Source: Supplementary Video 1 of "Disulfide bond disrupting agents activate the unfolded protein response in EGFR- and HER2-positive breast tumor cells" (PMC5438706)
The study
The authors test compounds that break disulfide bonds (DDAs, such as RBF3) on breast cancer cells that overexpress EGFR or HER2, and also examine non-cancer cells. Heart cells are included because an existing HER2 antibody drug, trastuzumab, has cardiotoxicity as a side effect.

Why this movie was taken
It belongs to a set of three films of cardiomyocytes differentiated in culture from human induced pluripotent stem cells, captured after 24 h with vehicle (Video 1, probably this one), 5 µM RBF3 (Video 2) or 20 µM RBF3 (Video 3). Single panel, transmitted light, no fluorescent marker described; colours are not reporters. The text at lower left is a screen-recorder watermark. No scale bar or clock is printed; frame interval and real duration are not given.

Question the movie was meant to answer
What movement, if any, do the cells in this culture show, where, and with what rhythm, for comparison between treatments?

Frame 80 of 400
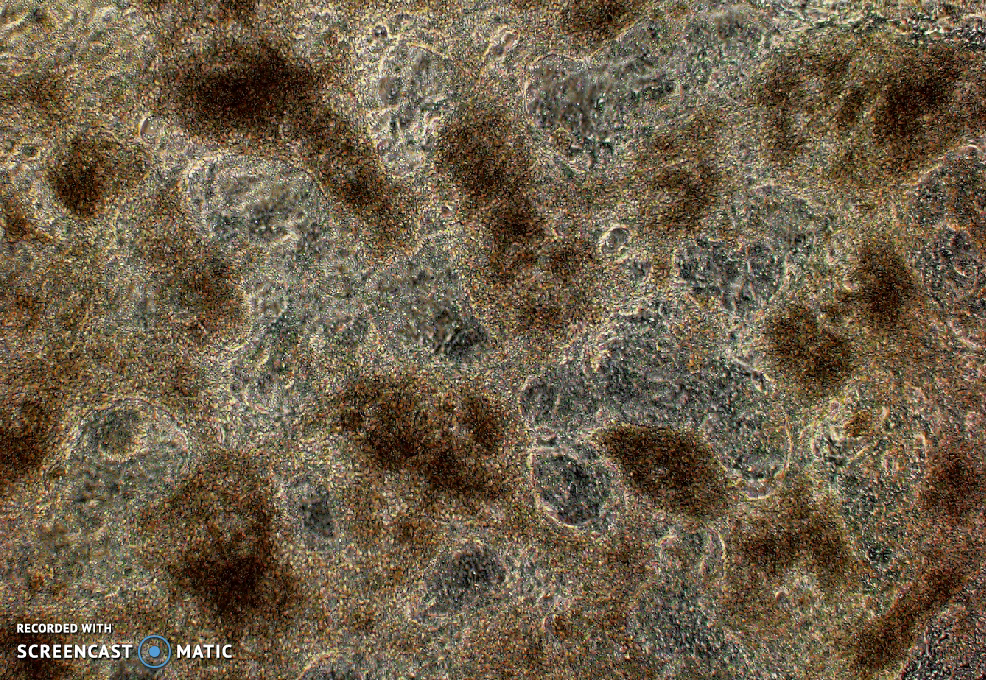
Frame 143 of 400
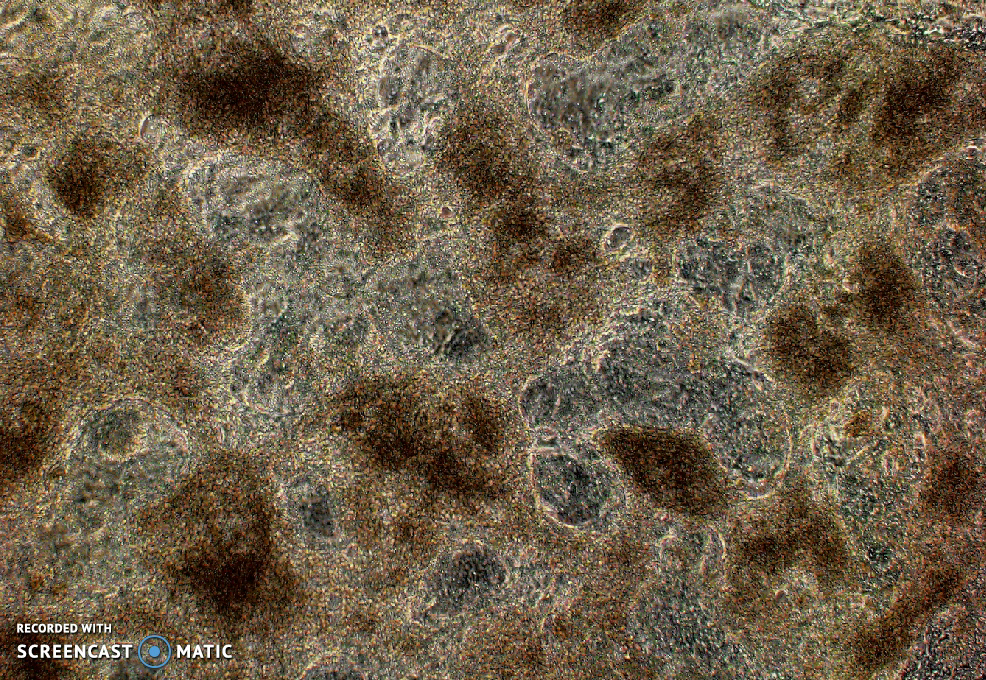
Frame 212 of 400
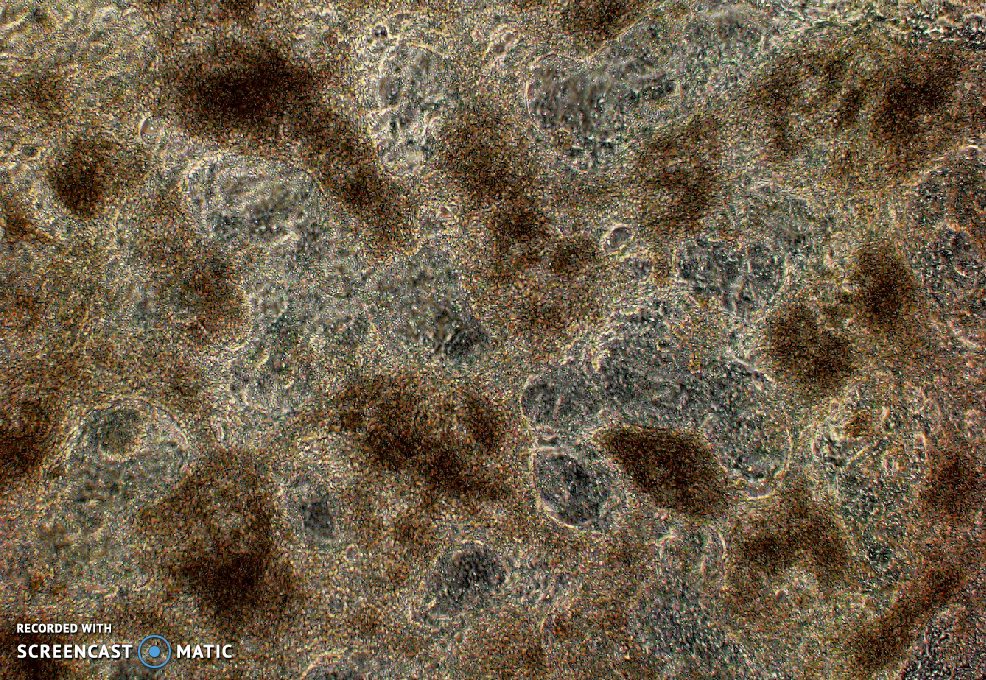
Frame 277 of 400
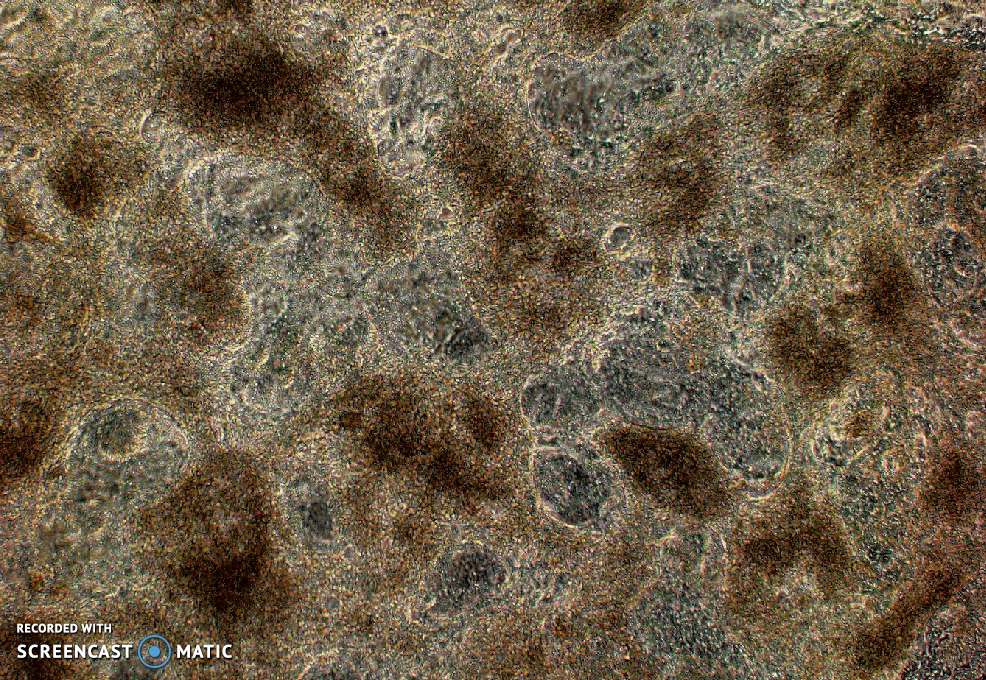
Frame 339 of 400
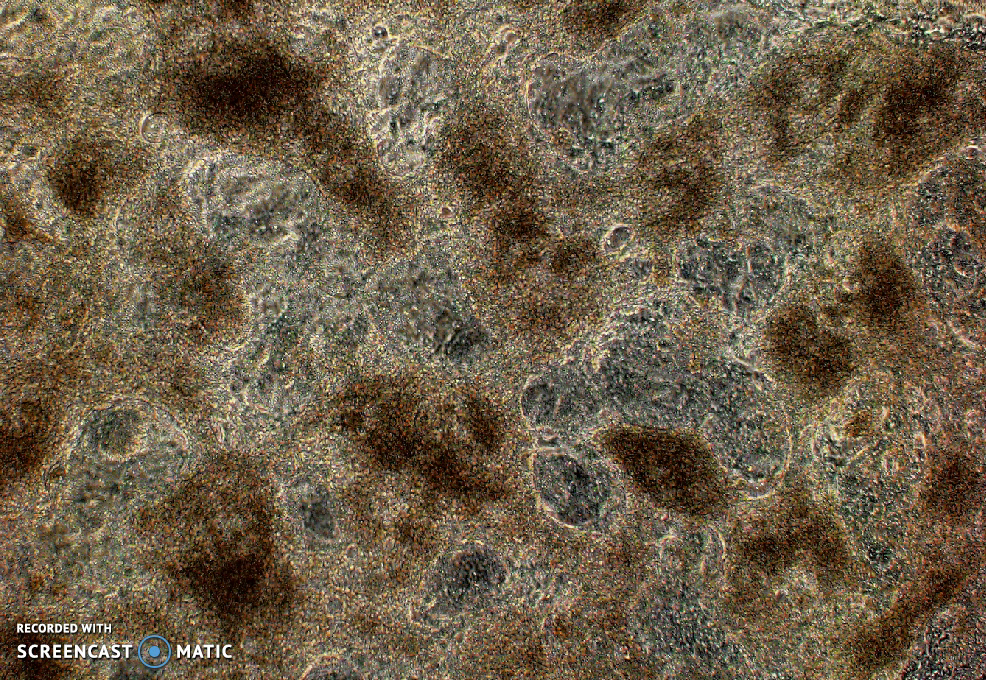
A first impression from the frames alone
Three of five pauses end at the same interval, about 21 frames, with the ring firing ahead of the paired mounds. Pauses 19 to 40, 254 to 275 and 337 to 358 all last about 21 frames. Extrapolating the paired cycle, the ring then precedes the next paired beat by about 2-3 frames each time. A repeatable interval that ends before the expected input arrives looks like an escape beat, giving a guess of about 21 frames for the territory's own pacemaker cycle. The other two pauses, 23-24 frames, end about together with the paired mounds, as if the input captured the tissue or a partial event (the ring crept near frame 98) reset its pacemaker.

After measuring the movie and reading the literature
Heart-cell pauses look like dropped, not escape, beats
In one control film of cultured human heart cells, the middle patch pauses five times, apparently because it lags ever further behind a faster neighbouring patch and then misses a beat; after all five pauses a strip of tissue outside the ring moves before the ring, which speaks against the ring restarting by its own clock.

What cannot be shown comes first. The film records motion, not voltage, so conduction and its failure are inferred from five pauses in one control film. A test I had leaned on, that pauses shorten when the previous beat comes late, does not beat a variable-escape null (p 0.08-0.10).

The culture does not beat as one tissue. Local contraction splits the field into a right-hand territory with a 13.84-frame period, an upper-left one at 14.59 and a lower one at 15.9. Between them lies the central mound with its ring, joined to the upper right by a bridge. Here all five pauses are real, 21.7-28.1 frames at the ring: three near 22-23, two longer. The ring leads the right mound by 2-5 frames after 4 of 5 pauses. Recorder duplicates limit timing to about a frame.

The fixed escape beat of the ring is unlikely. Tissue outside the ring moves first at 5 of 5 post-pause beats: the upper-right mound by 3.1-6.5 frames and the bridge by 1.4-3.7, as in 22 of 23 ring beats overall. The right territory makes 28 beats and the ring 23, five fewer for five pauses. Within runs the ring's interval exceeds the driver's in 16 of 17, so lag accumulates by about one frame per beat, then resets; pauses are spaced by 5.12, 3.93, 7.97 and 6.03 driver cycles. Growing lag, one dropped beat and reset is Wenckebach-type behaviour. The ring looks early after a pause because its lag has just been reset.

Against this, the upper end of the central mound ties with the bridge at 2 of 5 pauses, so a local start there is open; the lag steps do not shrink as in classic Wenckebach; one drop came at a short lag; the exact driver is unresolved. Phase slips of coupled pacemakers remain a serious rival.

The 20 uM RBF3 film shows similar grouping, with 29 of 33 non-independent spacings near whole driver cycles. The 5 uM film mainly shares one rhythm, with gaps at a few weakly moving sites. Since grouping occurs in vehicle, it cannot be credited to drug.

The paper states only that rate was unaltered; Fig. 7 and the supplement show no rhythm data. Group beating is classical, and uneven conduction in stem-cell myocytes is known. Only the instance is new.

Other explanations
Phase slips of weakly coupled pacemakers, no conducted wave: about 20%. FOR: also gives growing lag, one lost cycle, whole-cycle spacing. AGAINST: bridge-ring-central order and delays are nearly constant (2-4, 3-7 frames). A model fit or voltage map would be needed; not run.
Escape beat from the ring with a fixed 21-frame clock: about 5%. FOR: three pauses of similar length; ring ahead of the right mound at 4 of 5. AGAINST: bridge and TR move first at 5 of 5.
Escape from the upper central mound, top centre or TR: about 10%. FOR: upper mound tied with bridge at pauses 2 and 5; the top site (495,27) is earliest at pauses 1, 4 and 5 but is poorly timed (IQR 7.7 frames); pause-length slope cannot exclude a variable escape interval. AGAINST: right-hand clock not reset; upper mound follows the ring by 2.8-4.8 frames at pauses 1, 3, 4.
Passive tugging, focus or recorder artefact: about 5%. Duplicate frames hit all regions alike while neighbours stay regular, but divergence of motion can still include passive stretch.

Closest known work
Nearest opened: PMC11604727 (matched passages): group beating with dropped beats, described by Luciani in frog heart and by Wenckebach; atypical forms are commoner than classic. Same rhythm class; whole hearts, AV block.
PMC4585316 (opened, passages): stem-cell cardiomyocyte strands conduct slowly and unevenly with low Cx43; block was not observed in their strands. Gives a plausible weak-link substrate; no spontaneous dropped beats.
PMC5339708 (opened, passages): maps of pacemaker site and propagation in hPSC cardiomyocyte sheets; no dropped-beat grouping in the passages returned.
PMC5644204 and PMC6864514 (opened): no match for the block terms searched.
PMC8178324 (abstract only): interval synchronisation in clusters.
Left as new: only the instance, spontaneous grouped beating between visible territories in this published vehicle film. The search reached little of the older cultured-heart-cell literature, so absence is weak evidence.

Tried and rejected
Slope of pause length on earlier delay: withdrawn as decisive after the null simulation (p 0.08-0.10). TR2 as upstream driver: weakened, since TR leads it at 4 of 5 pauses. Phase locking of the post-pause beat: right clock resultant 0.88 (p 0.013), upper-left 0.55 (p 0.23), lower 0.44 (p 0.41), but the pre-pause phase is about as concentrated (0.84), so this does not separate models either. Local principal components merged or missed beats; raw frame-difference speed was too noisy. Equal spectral side-lines suggested beating between territories; the dropped-beat count explains them more simply.

